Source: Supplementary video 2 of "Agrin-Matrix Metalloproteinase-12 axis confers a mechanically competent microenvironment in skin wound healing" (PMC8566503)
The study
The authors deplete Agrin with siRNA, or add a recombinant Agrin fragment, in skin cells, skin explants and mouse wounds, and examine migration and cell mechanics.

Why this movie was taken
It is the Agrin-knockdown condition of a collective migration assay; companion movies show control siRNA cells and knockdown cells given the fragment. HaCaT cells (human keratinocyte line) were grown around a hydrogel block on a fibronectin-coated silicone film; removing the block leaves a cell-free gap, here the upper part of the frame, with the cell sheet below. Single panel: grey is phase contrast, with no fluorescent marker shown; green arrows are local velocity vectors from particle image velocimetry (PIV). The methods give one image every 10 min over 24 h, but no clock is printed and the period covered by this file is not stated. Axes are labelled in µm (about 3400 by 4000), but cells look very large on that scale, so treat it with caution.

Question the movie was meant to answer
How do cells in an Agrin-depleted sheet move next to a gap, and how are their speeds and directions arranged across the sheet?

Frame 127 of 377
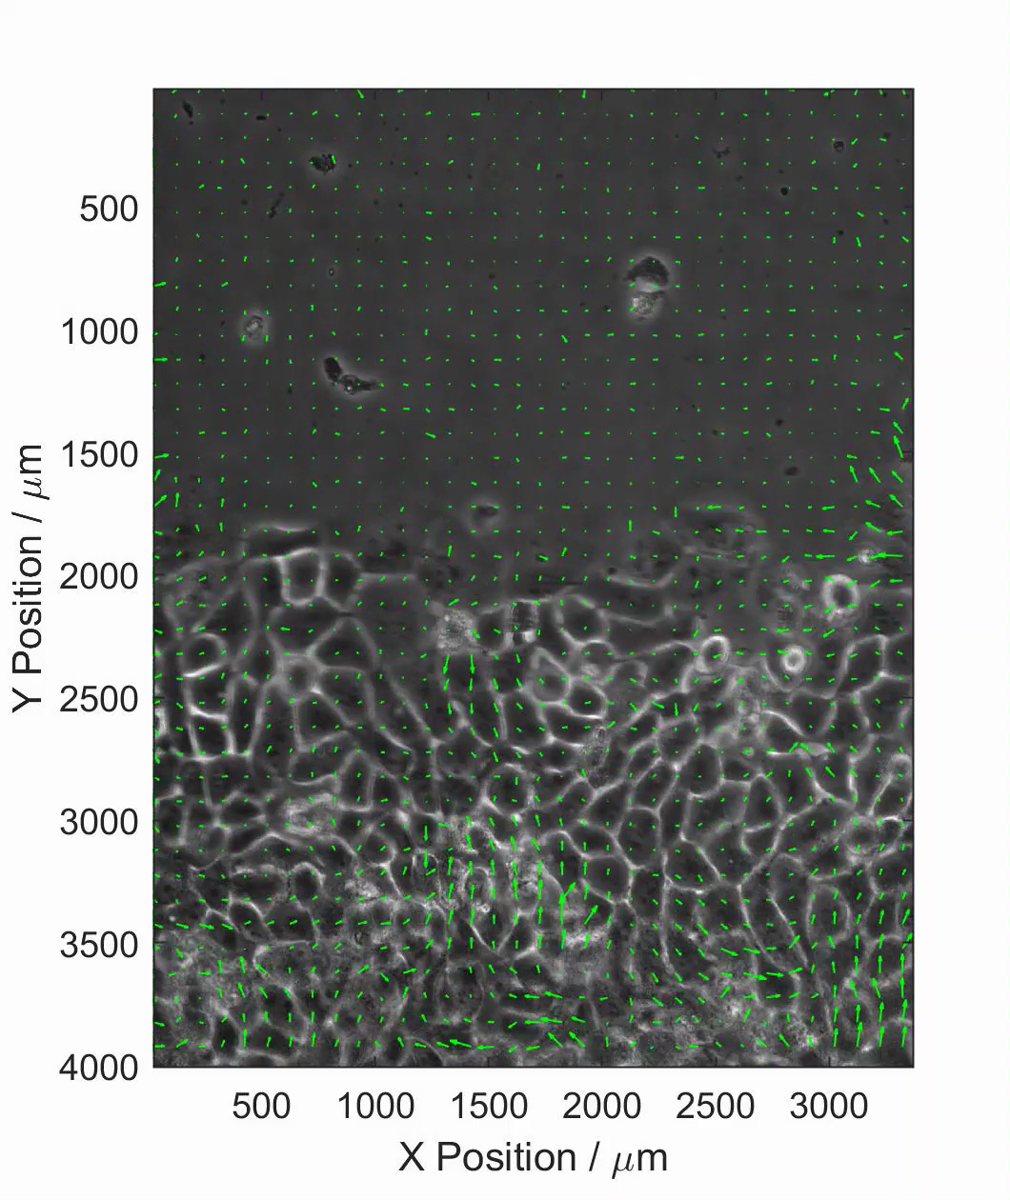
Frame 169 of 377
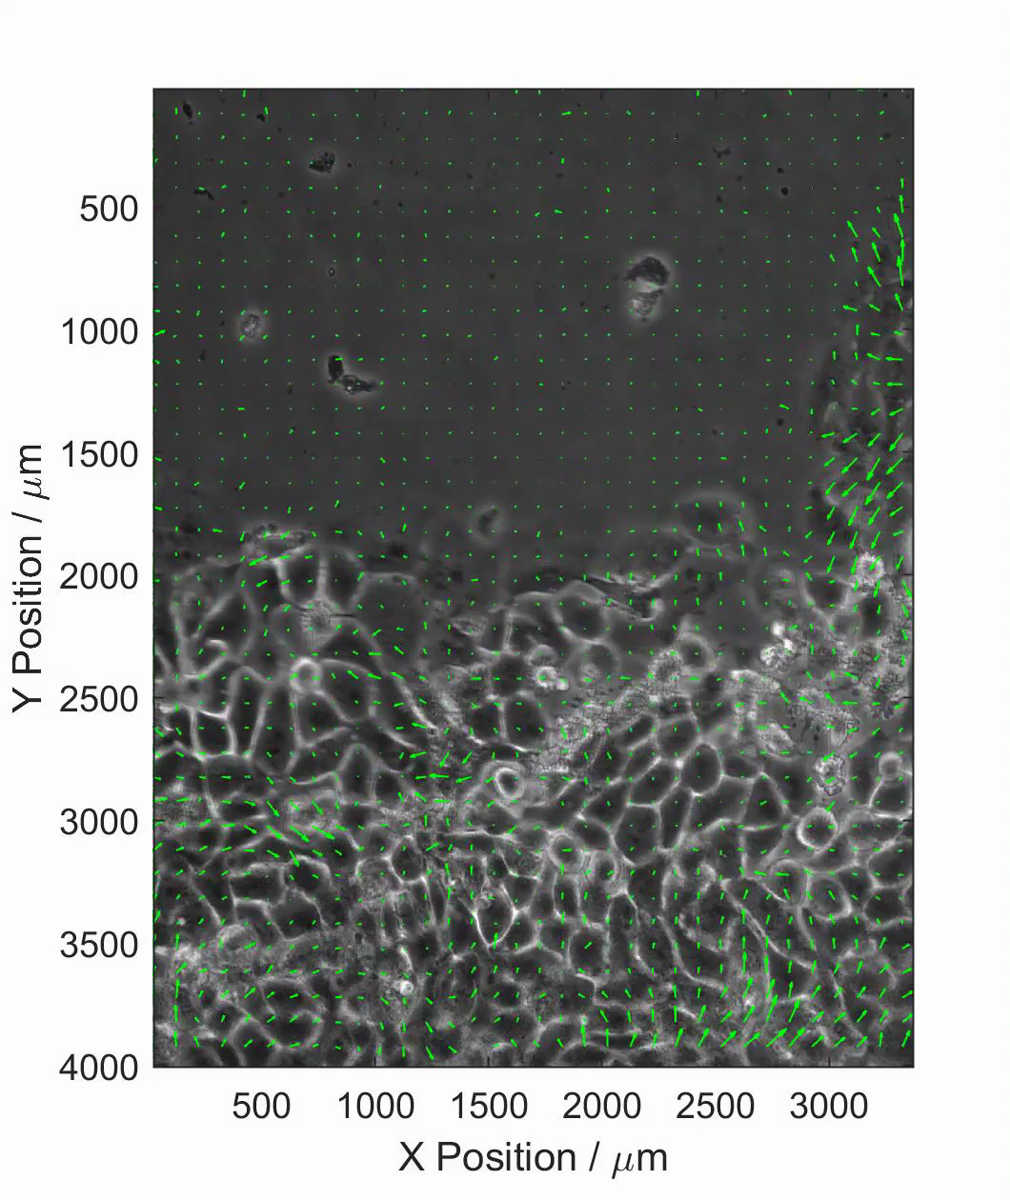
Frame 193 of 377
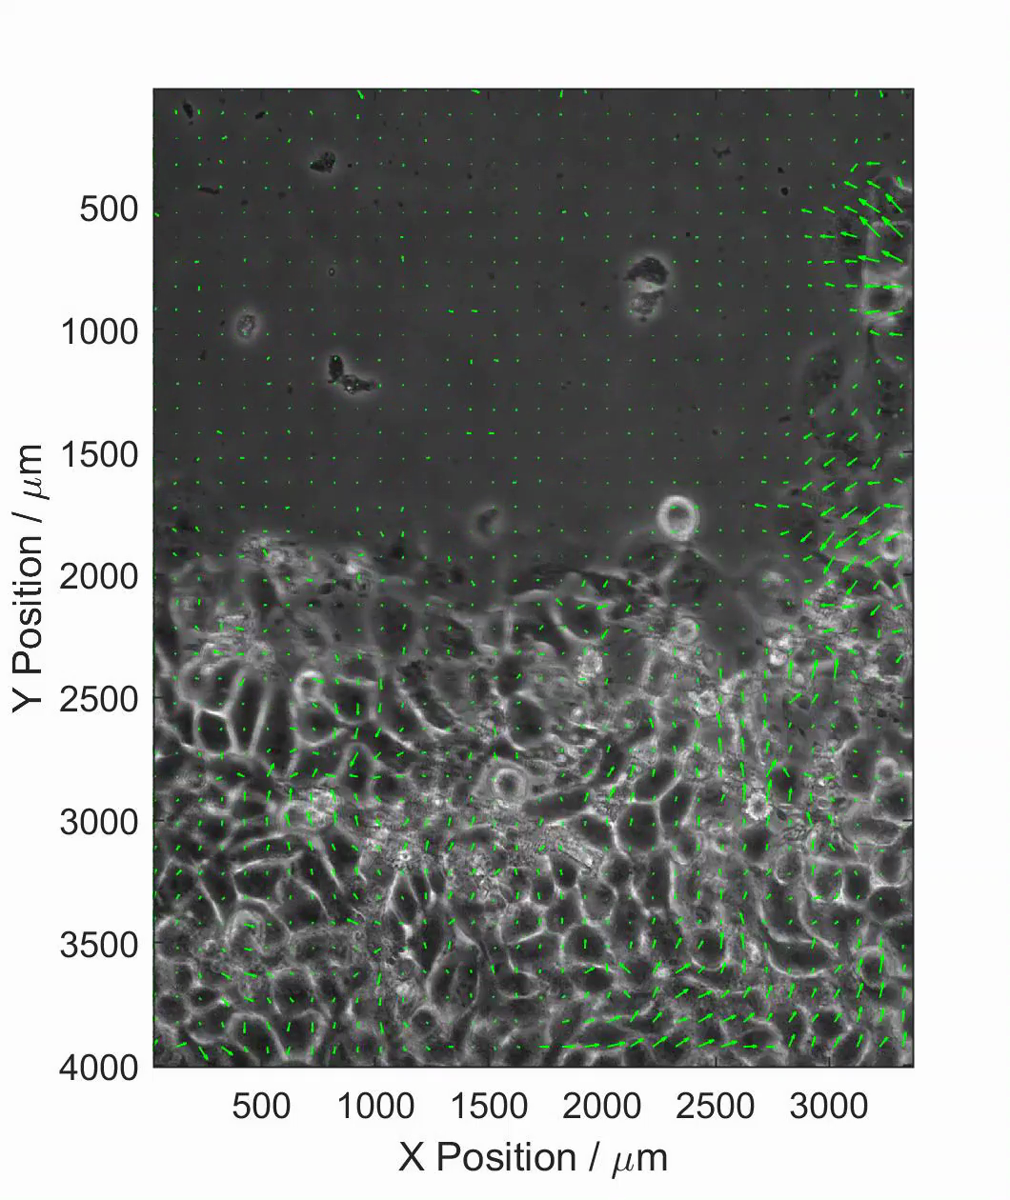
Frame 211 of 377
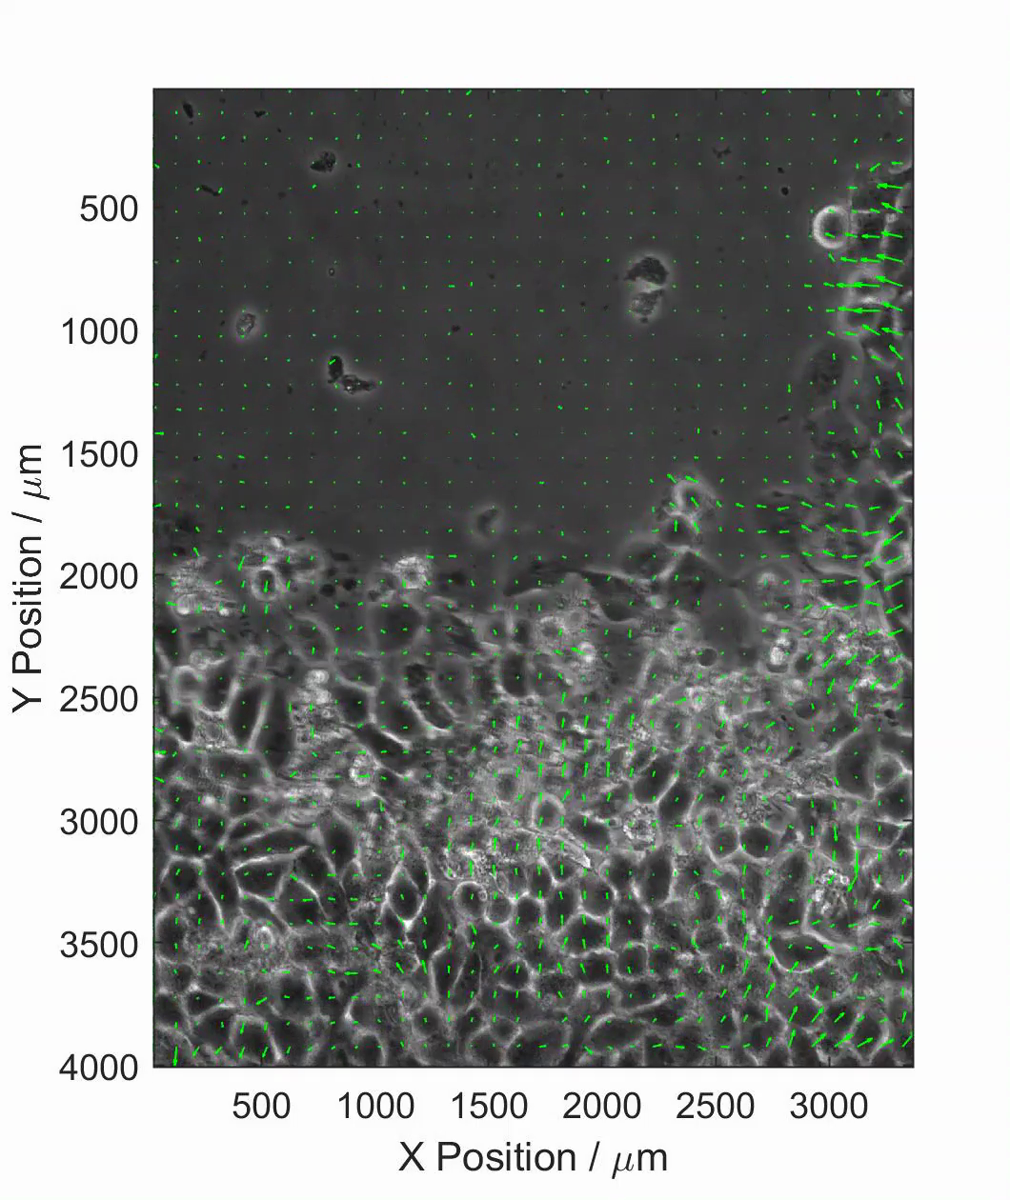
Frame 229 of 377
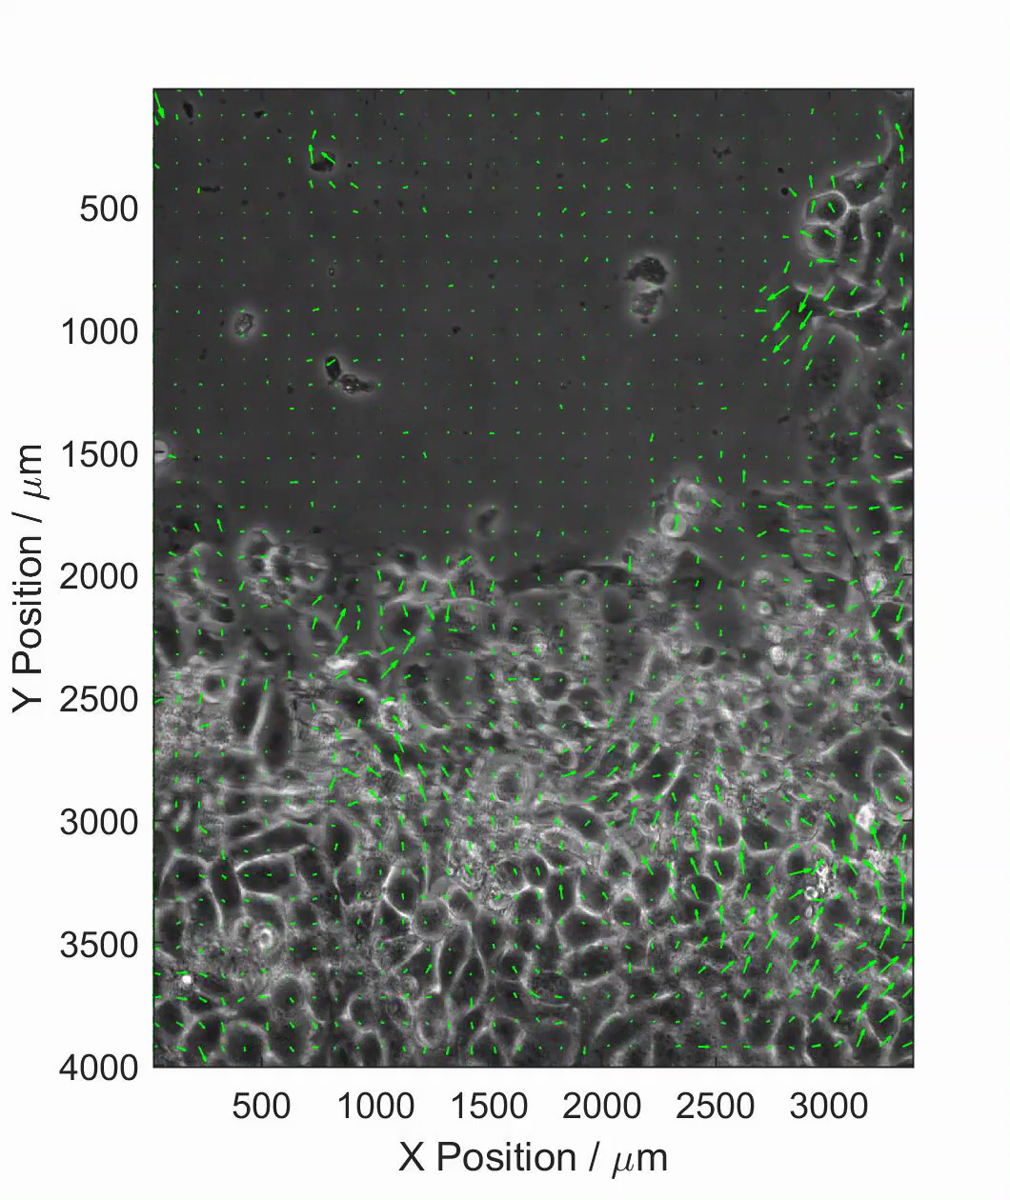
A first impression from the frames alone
A granular, border-losing state starts in front patches, merges, and spreads rearward to a fairly sharp boundary with living cobblestone. Seen: sharp-bordered cells turn granular in separate front patches (about 127 to 193). The patches join across the front half by about 247 to 277. Mid-depth cells are taken over later, including the sharp-bordered trio right of centre (267 to 331). From about 299 the central front outlines barely change while deeper cells still remodel. Known: low migration alone does not abolish ruffling and shape change. Inference: this looks like a spatially propagating loss of adhesion or viability that begins nearest free substrate, so the migration defect may be partly failed survival or anchorage of front cells, as well as poor coordination. Differentiation with multilayering, transfection toxicity or local culture damage remain alternatives.

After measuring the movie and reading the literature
Stalled skin-cell zone turns granular and motionless
In one movie of an Agrin-depleted skin-cell sheet, a broad band of cells that had already stopped advancing loses its outlines and goes quiet while deeper cells stay sharp-bordered, but whether the cells die, pile up, or are harmed by the imaging cannot be told from this film.

The cause cannot be tested here: there is no death marker, no z-section, no unlit field, and only one Agrin-knockdown movie.

The change itself is real. Cells sharply outlined at frames 97-145 become a bright, granular band with few readable borders. With arrows masked, dark cell interiors almost vanish at y 2450-3200 (0.27-0.33 to 0.02-0.06) but persist at y 3450-3950. Opposite trends in nearby bands argue against focus or exposure. By frames 306-377 the front shows essentially no measurable displacement while deeper cells still shift a little.

The described spread is only partly borne out. Dark interiors are lost at similar times from y 2200 to 3200, median about 198-252, and two of the earliest columns lie in mid-depth. The contrast measure instead puts the front row slightly ahead (~192 against ~210), and empty pockets bias the front-row onset late. Later, incomplete loss below y 3200 is clear. Closeness to free substrate is not sufficient: cells entering from the right border it and mostly keep clear outlines, although one clump there turns granular.

Two measurements bear on meaning. The sheet had stalled by about frame 102, before the granular change, so visible breakdown did not cause the first arrest. And the final boundary traces back close to the picture's bottom edge: 9 of 13 columns within 200 units, but only 1 of 13 at or beyond it. Tracking was poor early. This hints that cells longest in the picture fail, and Methods do describe repeated mercury-lamp imaging. Against it, the traced boundary moves with time, and 2 of 2 controls and 1 of 1 rescue stay cobblestone.

In 2 of 2 MMP12-depletion movies, one with the Agrin fragment, the front also stalls and gathers rounded and granular clusters, seen by eye and not detected by my contrast measure. This weakens Agrin specificity. Crowding and layering over a stalled front remains as plausible as death.

The source paper, the only one opened, reports slow migration, weaker traction, softer cells and fewer proliferating followers. Its Fig. 3l panel shows the earlier intact look; supplementary figure pages were not viewed. Light damage and deterioration of cell sheets are known kinds of event (abstracts only). What remains is a caution: late velocity maps from this movie may include unhealthy or overlapping cells.

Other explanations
1. Agrin-dependent failed survival or anchorage, independent of imaging (~20%). For: absent in 2 controls and 1 rescue; contrast falls slightly earlier in the front row. Against: one knockdown movie; entrants beside free substrate mostly intact; a milder similar state in 2 of 2 MMP12-depletion movies, one with sAgrin.
2. Crowding, stratification or differentiation over a stalled front (~35%, may combine). For: cells traced from y3950 creep 65-344 units forward after frame 120, brightness rises, outlines overlap. Against: front step 0.0-0.6 units late on, rounded bright cells and debris. Not separable from death in phase contrast.
3. Transfection toxicity or damage at block removal (~10%). For: loose bright cells at start, zone near the margin. Against: the sheet advanced well before frame 96.
4. Focus, exposure, arrow or compression artefact (~5%). For: contrast rises overall before frame 126. Against: later opposite trends in neighbouring bands.
5. Strong death wave from the free edge (within 1; ~5%). Against: four bands from y2200 to 3200 lose dark interiors at similar times. For: the contrast measure and the rearward-moving boundary.

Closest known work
Nearest paper opened: PMC8566503, the source. Same cells and movie; migration, traction and proliferation defects, not border loss. What is left as new is only the description of the late band, its order after the stall, and its boundary.
Not opened, abstract openings only: PMC8718804 (light alters PC3 cell motility; no sheet), PMC11567556 (phototoxic damage in intestinal organoids), PMC12738901 (framework for label-free phototoxicity), PMC5990758 (backward velocity waves in monolayers, motion rather than border loss), PMC8801576 (agrin in lung cancer cells). Five searches found no report of this pattern; they are too narrow to establish absence.

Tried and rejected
Fine-texture profiles barely separated granular from cobblestone areas. Raw frame-to-frame change falls to near the empty-gap floor (~0.3) in most zones late on, so it does not show that the front alone is still; block matching was used instead. Cell-scale contrast did not clearly detect the milder MMP12 clusters, so those rest on the eye; some boxes there included margin. My first draft said there was no front-first timing; the contrast measure partly disagrees and the front-row onset is biased, so this is narrowed. It also said deep intact cells had largely entered from outside; only 1 of 13 boundary columns traces to or beyond the edge, so this is narrowed to "near the edge". SDS kill as the cause was rejected: blank last images occur in videos 3 and 6 but the change here is gradual. Elapsed time not established.

